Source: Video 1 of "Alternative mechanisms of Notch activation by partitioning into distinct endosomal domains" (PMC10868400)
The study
The authors use cultured Drosophila cells, wing discs and human cells to ask where the receptor Notch sits on endosome membranes, and how Notch regulators, ESCRT components and Notch mutations affect its location and signalling.

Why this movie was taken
It is the live-cell control condition, for comparison with cells given other treatments. Living S2R+ cells express Notch tagged with EGFP (green) and human caveolin-1 tagged with mRFP (Cav1-mRFP, red), used as a reporter of cholesterol-rich, raft-like membrane. No Deltex or Su(dx) is co-expressed. An endosome membrane marker (SNAP-2xFYVE, far-red) was also imaged, but no blue channel is evident in the two frames seen. Single panel; spinning disc confocal, average projection of three planes, one image every 10 s. The printed clock runs from 00:00 to 03:10 (min:s), although the caption gives 10 min of recording. Scale bar 2 µm. No structures are labelled in the frames.

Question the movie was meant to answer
Where are the Notch and Cav1 signals relative to each other on endosomes in control cells, and how do their positions behave over time?

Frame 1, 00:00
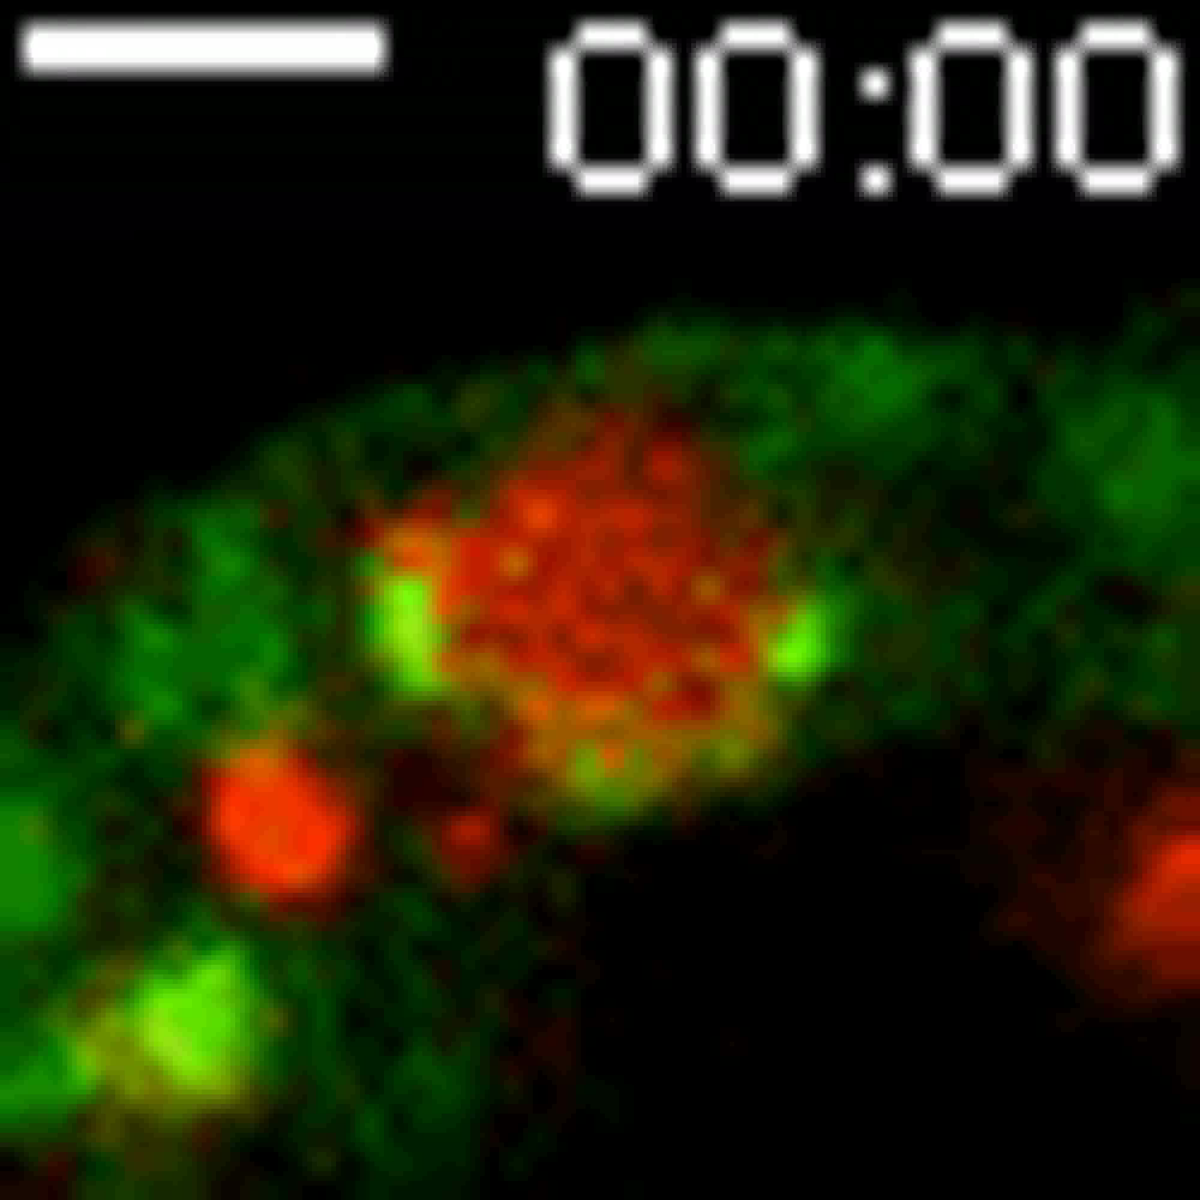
In this S2R+ cell, Notch is gathered into patches at the edge of a large Cav1-bearing compartment, probably an endosome, though the endosome marker is not evident here to confirm it. From other work, Notch is continually internalised from the cell surface. On endosomes it can be recycled, remain on the limiting membrane, or be sorted by ubiquitination and ESCRT into internal vesicles for degradation. Where it sits matters, because Notch left on the limiting membrane can, in some contexts, be activated without ligand. Deltex promotes a clathrin-dependent entry route and Su(dx) a clathrin-independent, sterol-dependent one (PMC8961608). Neither is co-expressed here, so the movie probes the baseline: does Notch share raft-like, Cav1-rich membrane, and is its position stable?

At time zero, Cav1 spreads across the roughly 2 µm compartment, while Notch is concentrated in two compact patches on opposite flanks, with weaker, mixed signal along one side of the rim. The patches are not free of Cav1: its level under them is about 80% and 60% of that in the compartment's centre, and a Cav1-bright spot adjoins one of them. Notch thus forms its own domains without being clearly excluded from Cav1-rich membrane. Averaging three planes could make a Cav1-coated surface look filled, so luminal Cav1 cannot be inferred. Nearby, one smaller body is rich in Cav1 with little Notch, and another is Notch-rich with partial overlap, so compartments differ in content. Fainter Notch through the cytoplasm probably represents small carriers or biosynthetic membranes.

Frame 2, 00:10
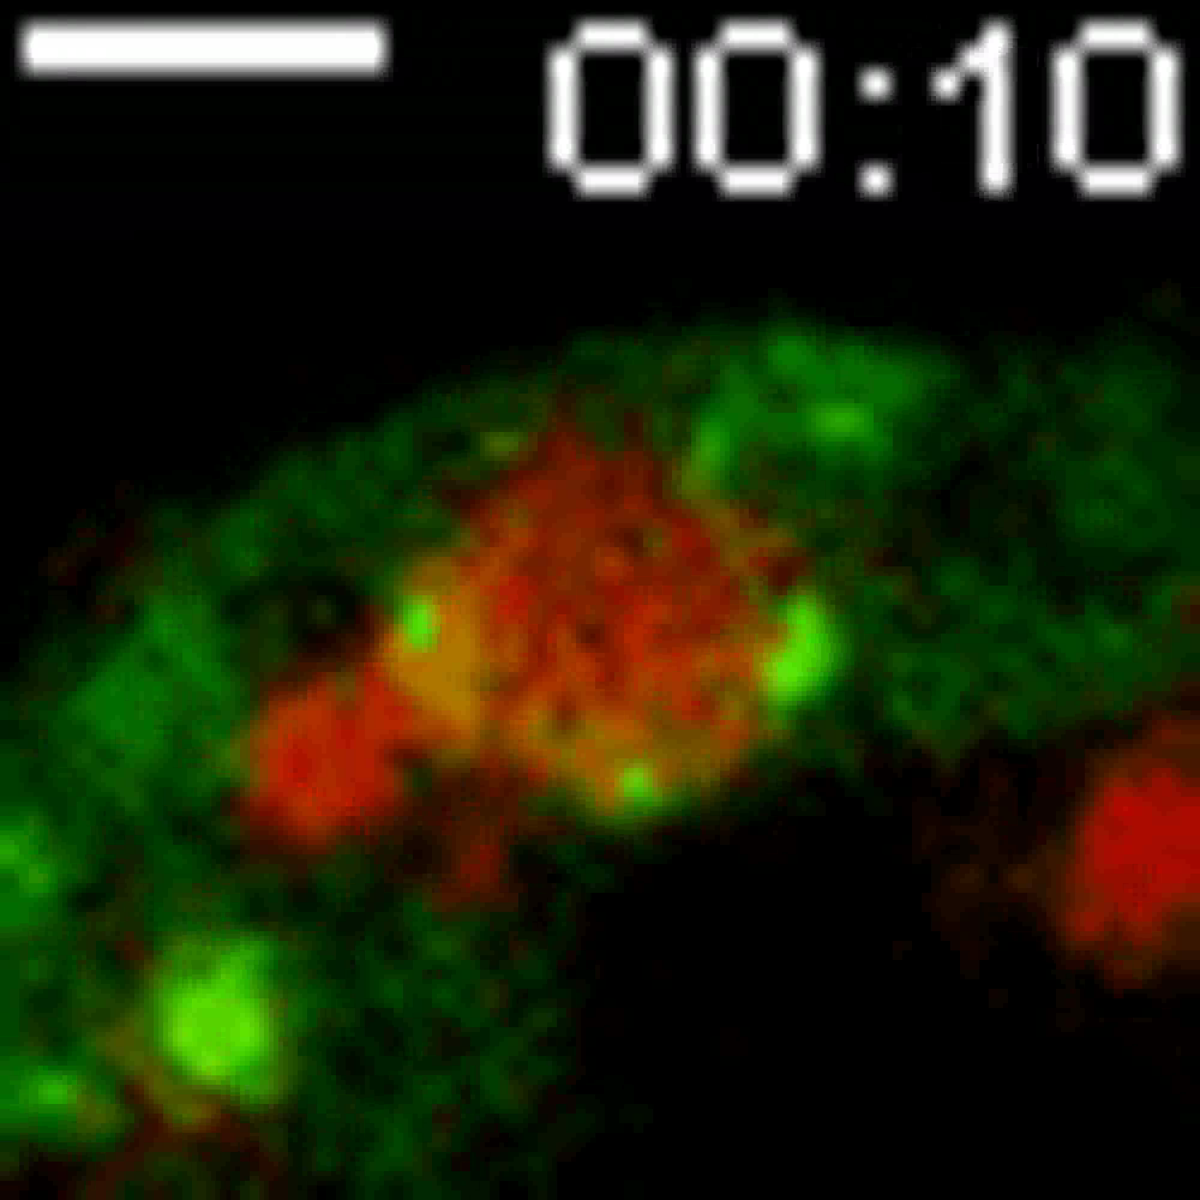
The large compartment keeps Notch in discrete domains, but those domains are being remodelled within seconds. The Notch patch on the flank facing the smaller Cav1-rich body has shrunk to a small focus beside a broader zone where Notch and Cav1 signals mix, while the patch on the opposite flank persists and a compact Notch spot now stands out on the lower rim. Notch may be spreading into or mixing with Cav1-bearing membrane at the first site, but a patch rotating out of the averaged planes, or another vesicle overlapping it, would look similar.

The Cav1-rich body has moved roughly 0.4 µm and now abuts that flank. The opposite patch barely moved, so this is not simply drift of the whole cell. A short motor-driven step or constrained diffusion could produce it, and the contact may be docking. Fusion is not shown, because the body remains distinct. The separate Notch-rich body also keeps its identity.

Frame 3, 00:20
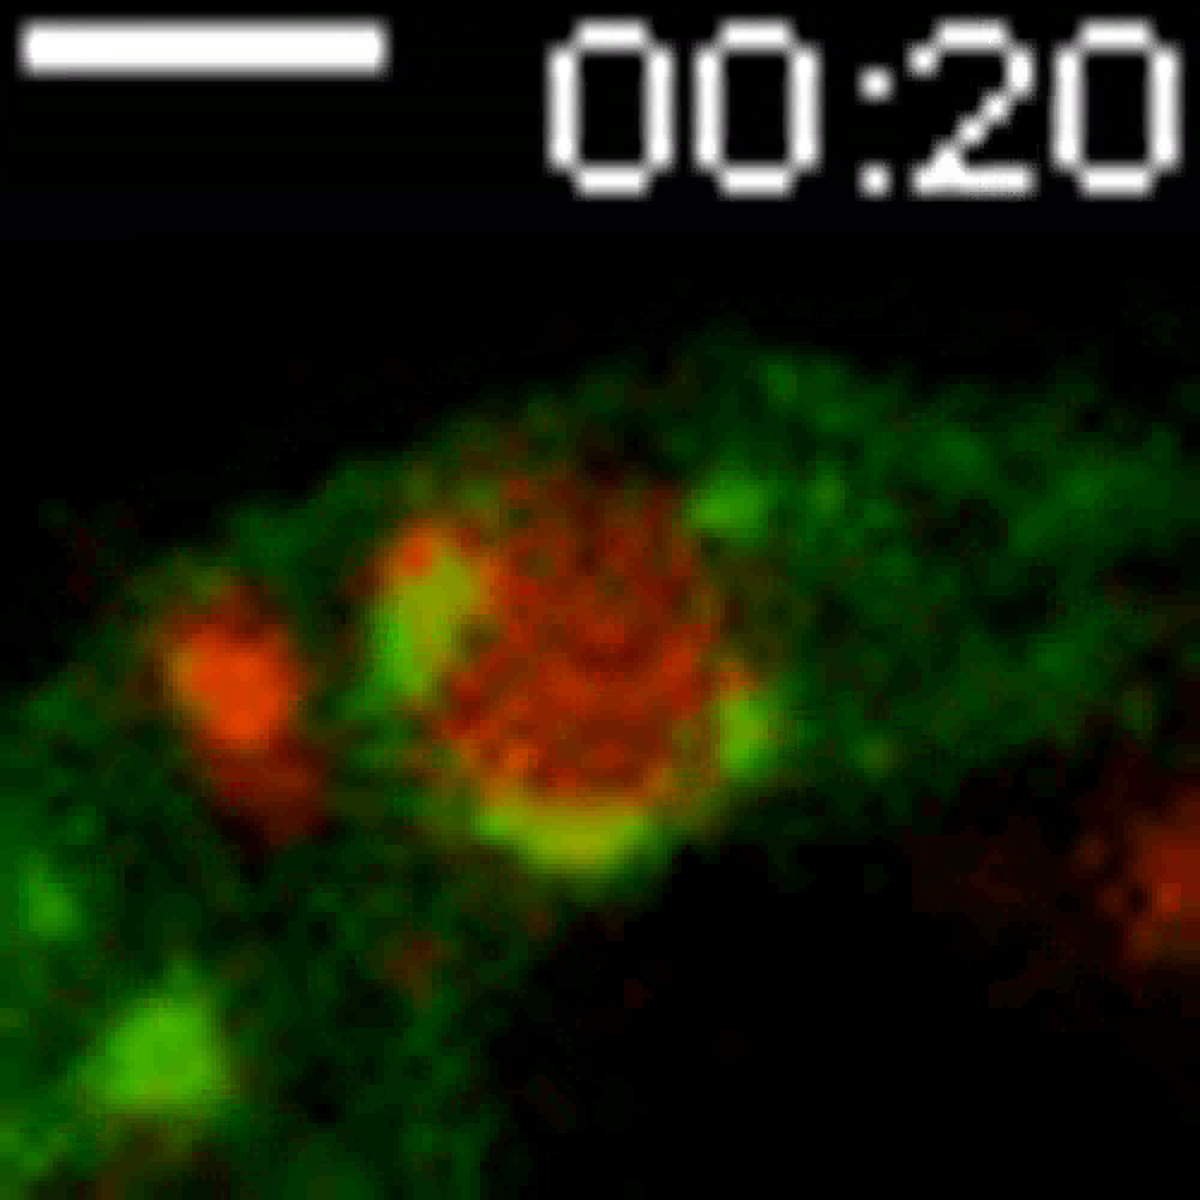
The large compartment keeps its Notch in domains at the rim, outside a mainly Cav1-bearing centre, even as those domains change shape. On the flank where Notch had dwindled to a focus, Notch is again an elongated patch, partly overlapping Cav1. The earlier shrinkage was therefore not lasting loss or mixing into the Cav1-rich membrane. A Cav1-bright spot, about a third brighter than the centre, lies roughly 0.5 µm along the rim from this patch, so here the peaks of Notch and Cav1 are neighbours rather than coincident. The lower-rim spot has broadened into a crescent about 1 µm long that also overlaps Cav1, while the opposite patch is weaker and nearer that crescent. Notch domains probably slide and merge within the membrane, or the whole compartment tilts and turns through the averaged planes. New delivery is possible, but no arriving carrier is visible.

The small Cav1-rich body has moved about 0.6 µm away, leaving Notch-containing cytoplasm between it and the compartment. Its contact was thus brief, arguing against stable docking. It may be carried along microtubules, although local cytoplasmic movement could contribute, since the Notch-rich body also shifted.

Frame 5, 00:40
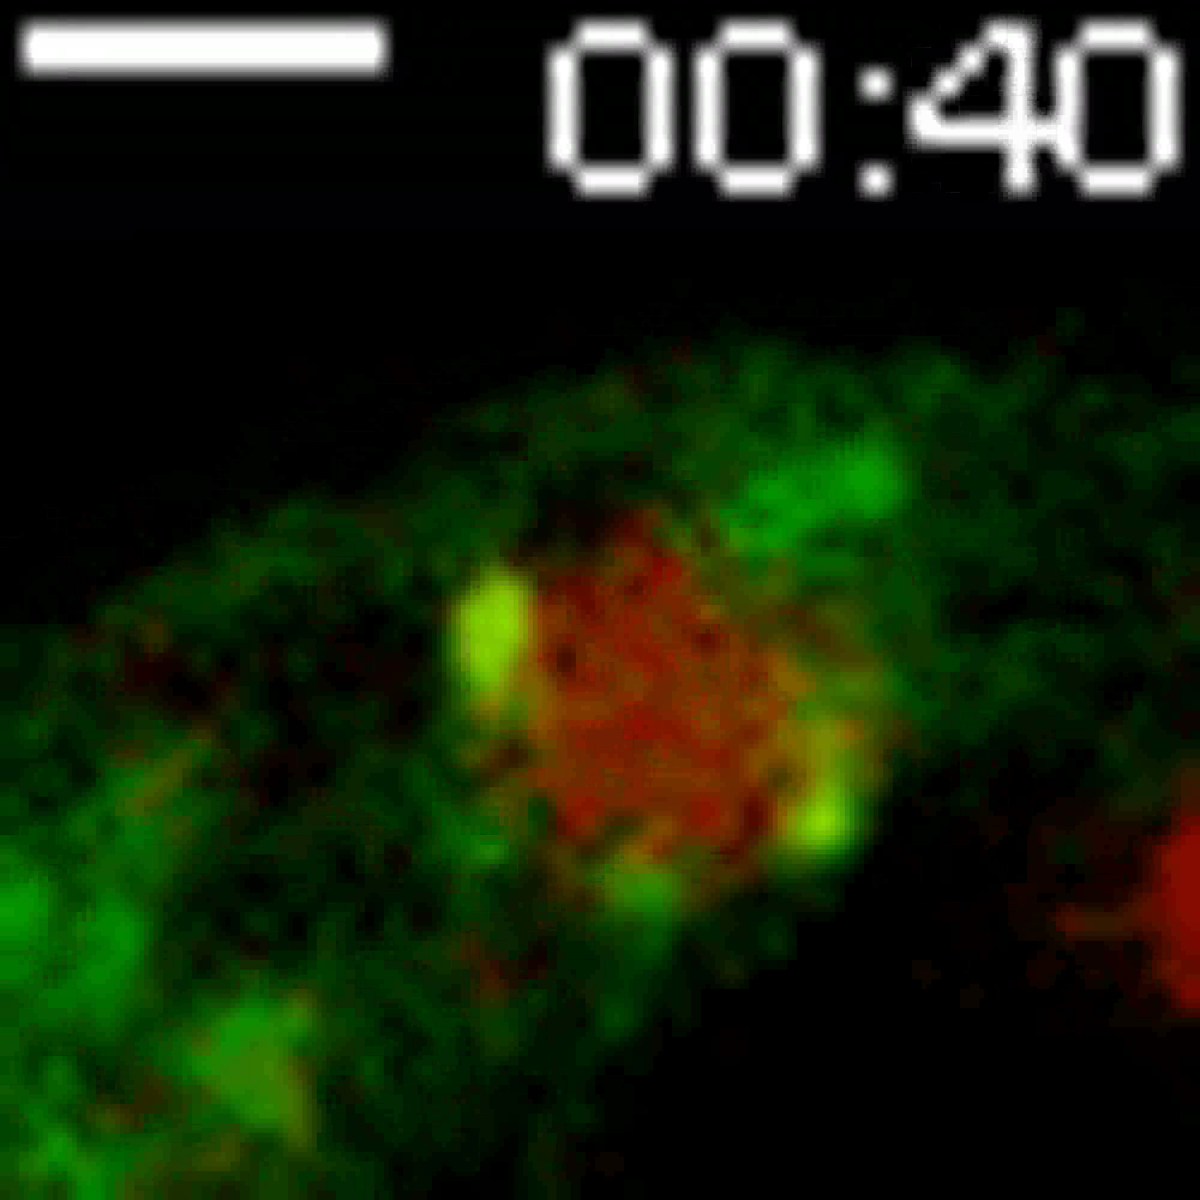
The large compartment keeps Notch at its rim while the Notch domains join and separate within seconds. At 00:30 the lower crescent and the opposite-flank patch form one continuous arc, but every Notch patch on the rim is dimmer then, while cytoplasmic Notch is not, so a tilt or focus excursion may account for part of this joining. By 00:40 the signal has recovered and the arc has resolved into a bright focus with a mixed Notch-Cav1 zone beside it and a weaker spot below. The patch on the other flank shifted little relative to the compartment and became compact, so simple in-plane rotation does not explain the change. Lateral flow and coalescence of membrane domains could contribute alongside the tilt.

That compact patch now coincides with the Cav1-bright spot it lay beside at 00:20, and both strong Notch patches carry Cav1 at about the level of the centre. Notch is clustered, but at this moment shares membrane with Cav1, so the two domains probably meet and part.

The compartment itself moved about 0.6 µm. Beyond its rim, Cav1-poor Notch bodies have gathered into an elongated cluster, possibly carriers or a tubule; fusion is not shown. The small Cav1-rich body was reduced to a faint trace by 00:30, most likely out of the imaged planes, since the compartment gained no matching Cav1.

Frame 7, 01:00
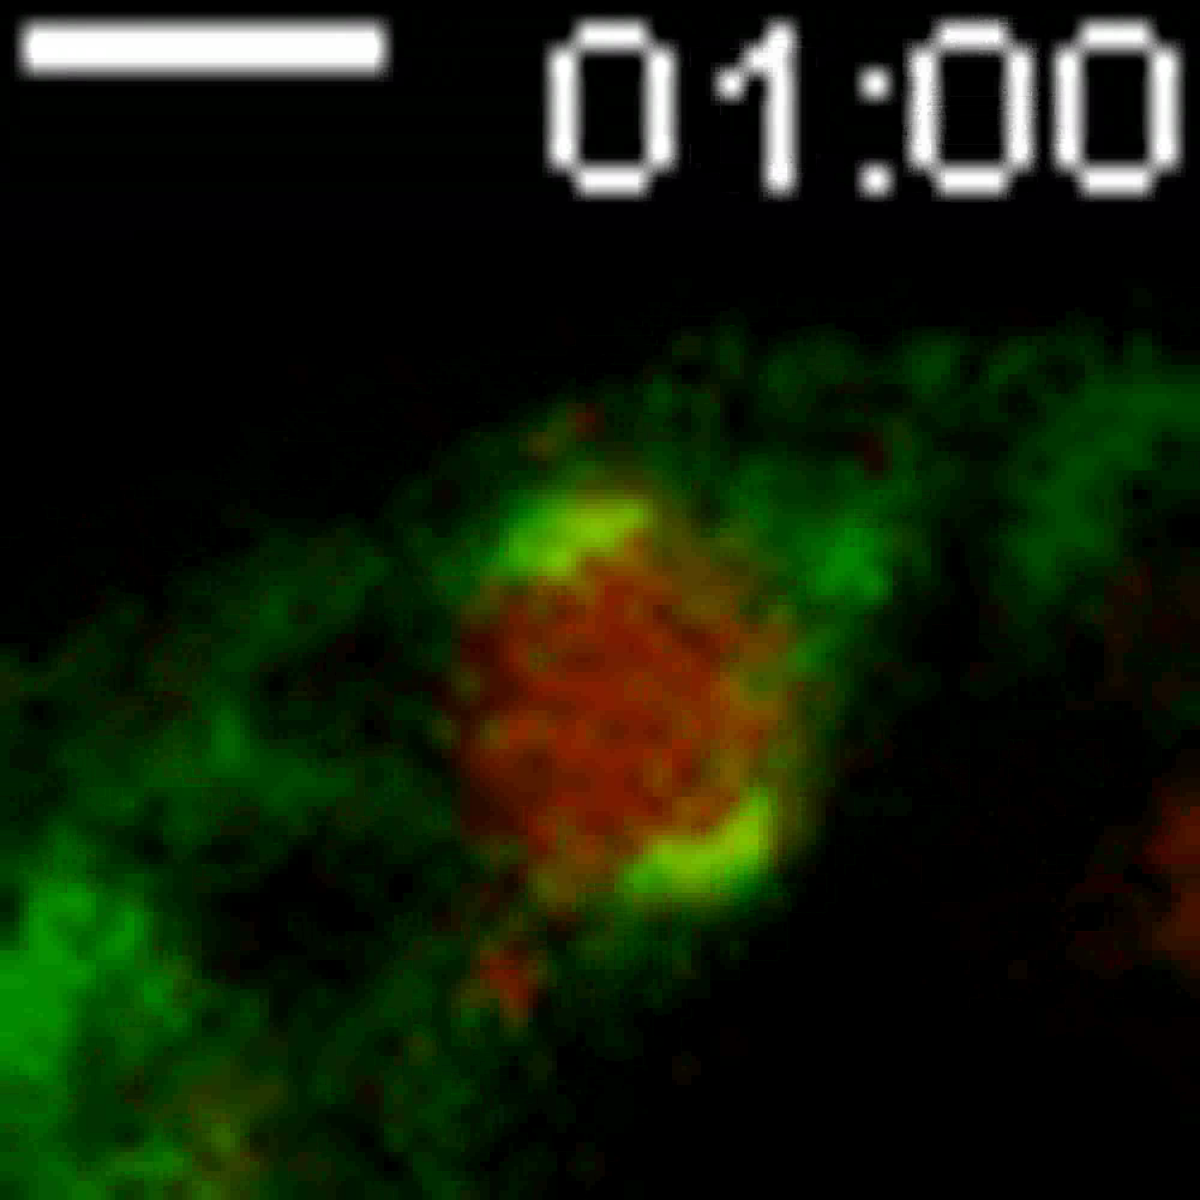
The compartment is consolidating its Notch into fewer domains, which slide around the rim without dispersing into the Cav1-bearing centre. The lower focus and the weaker spot beside it remained separate at 00:50, but by 01:00 they form one crescent on the lower rim, consistent with membrane domains coalescing. The opposite-flank patch probably travelled nearly 1 µm around the rim, mostly in the last 10 s, although replacement by another domain cannot be excluded.

Both major domains shifted in the same rotational sense, so the compartment may have turned, but their unequal shifts imply additional lateral movement or tilt. Both still overlap Cav1 signal, weakening a simple Notch-versus-raft separation.

Outside the rim, the Cav1-poor Notch cluster briefly extended toward the compartment, then became smaller and dimmer; delivery is possible but not shown. A small Cav1-rich body has brightened below the compartment, with a faint Cav1 bridge at 00:50 that could be a tubule or mere proximity.

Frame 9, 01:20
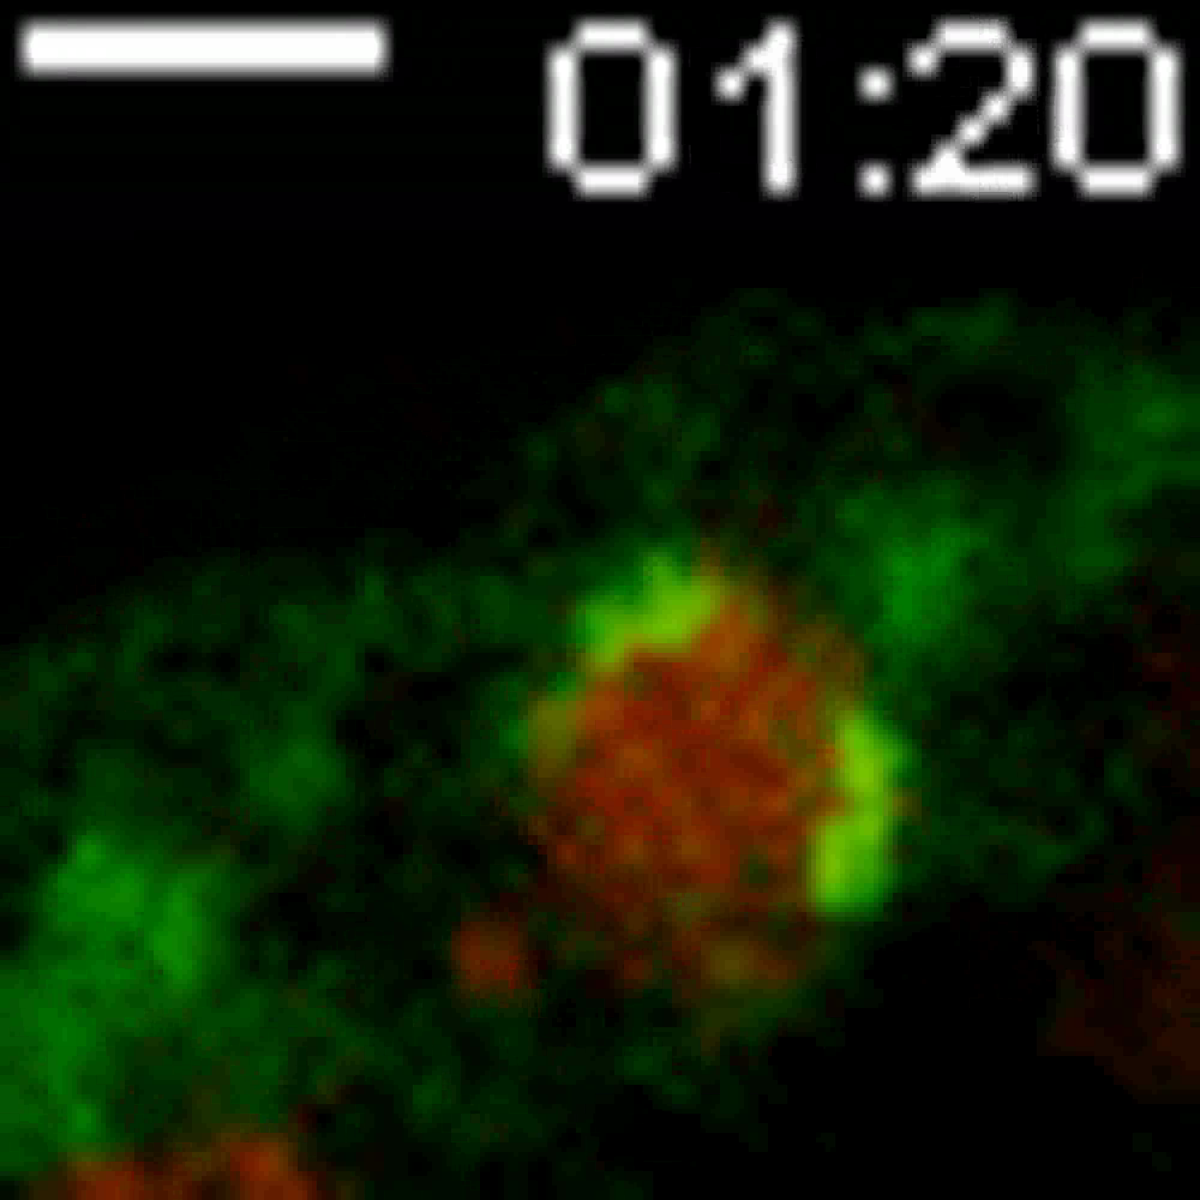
The compartment keeps its two Notch domains intact, but one moves along the rim while the other ends near where it began. The former lower-rim crescent reverses its drift of the previous 20 s and swings back by about 50°, or 0.8 µm, mostly between 01:10 and 01:20, to the flank nearest the cytoplasmic Notch cluster. Its movement is therefore back and forth rather than a steady advance. The opposite domain shifted by only about 10°. Rigid in-plane rotation cannot explain this, because the distance between the two domains shortened from about 2.0 to 1.6 µm. The domain probably slides laterally in the limiting membrane, though tilt about an axis near the stationary domain remains possible.

The travelling crescent stayed compact, about 1.1 to 1.4 µm long, and kept its Cav1 overlap, so something, perhaps lipid-protein interactions, holds Notch together as it moves. Weak mixed zones elsewhere on the rim may be minor domains.

The whole compartment moved about 0.5 µm while the small Cav1-rich body stayed nearly still, which argues against a rigid tether between them. The Notch cluster outside remains separate, with no delivery evident.

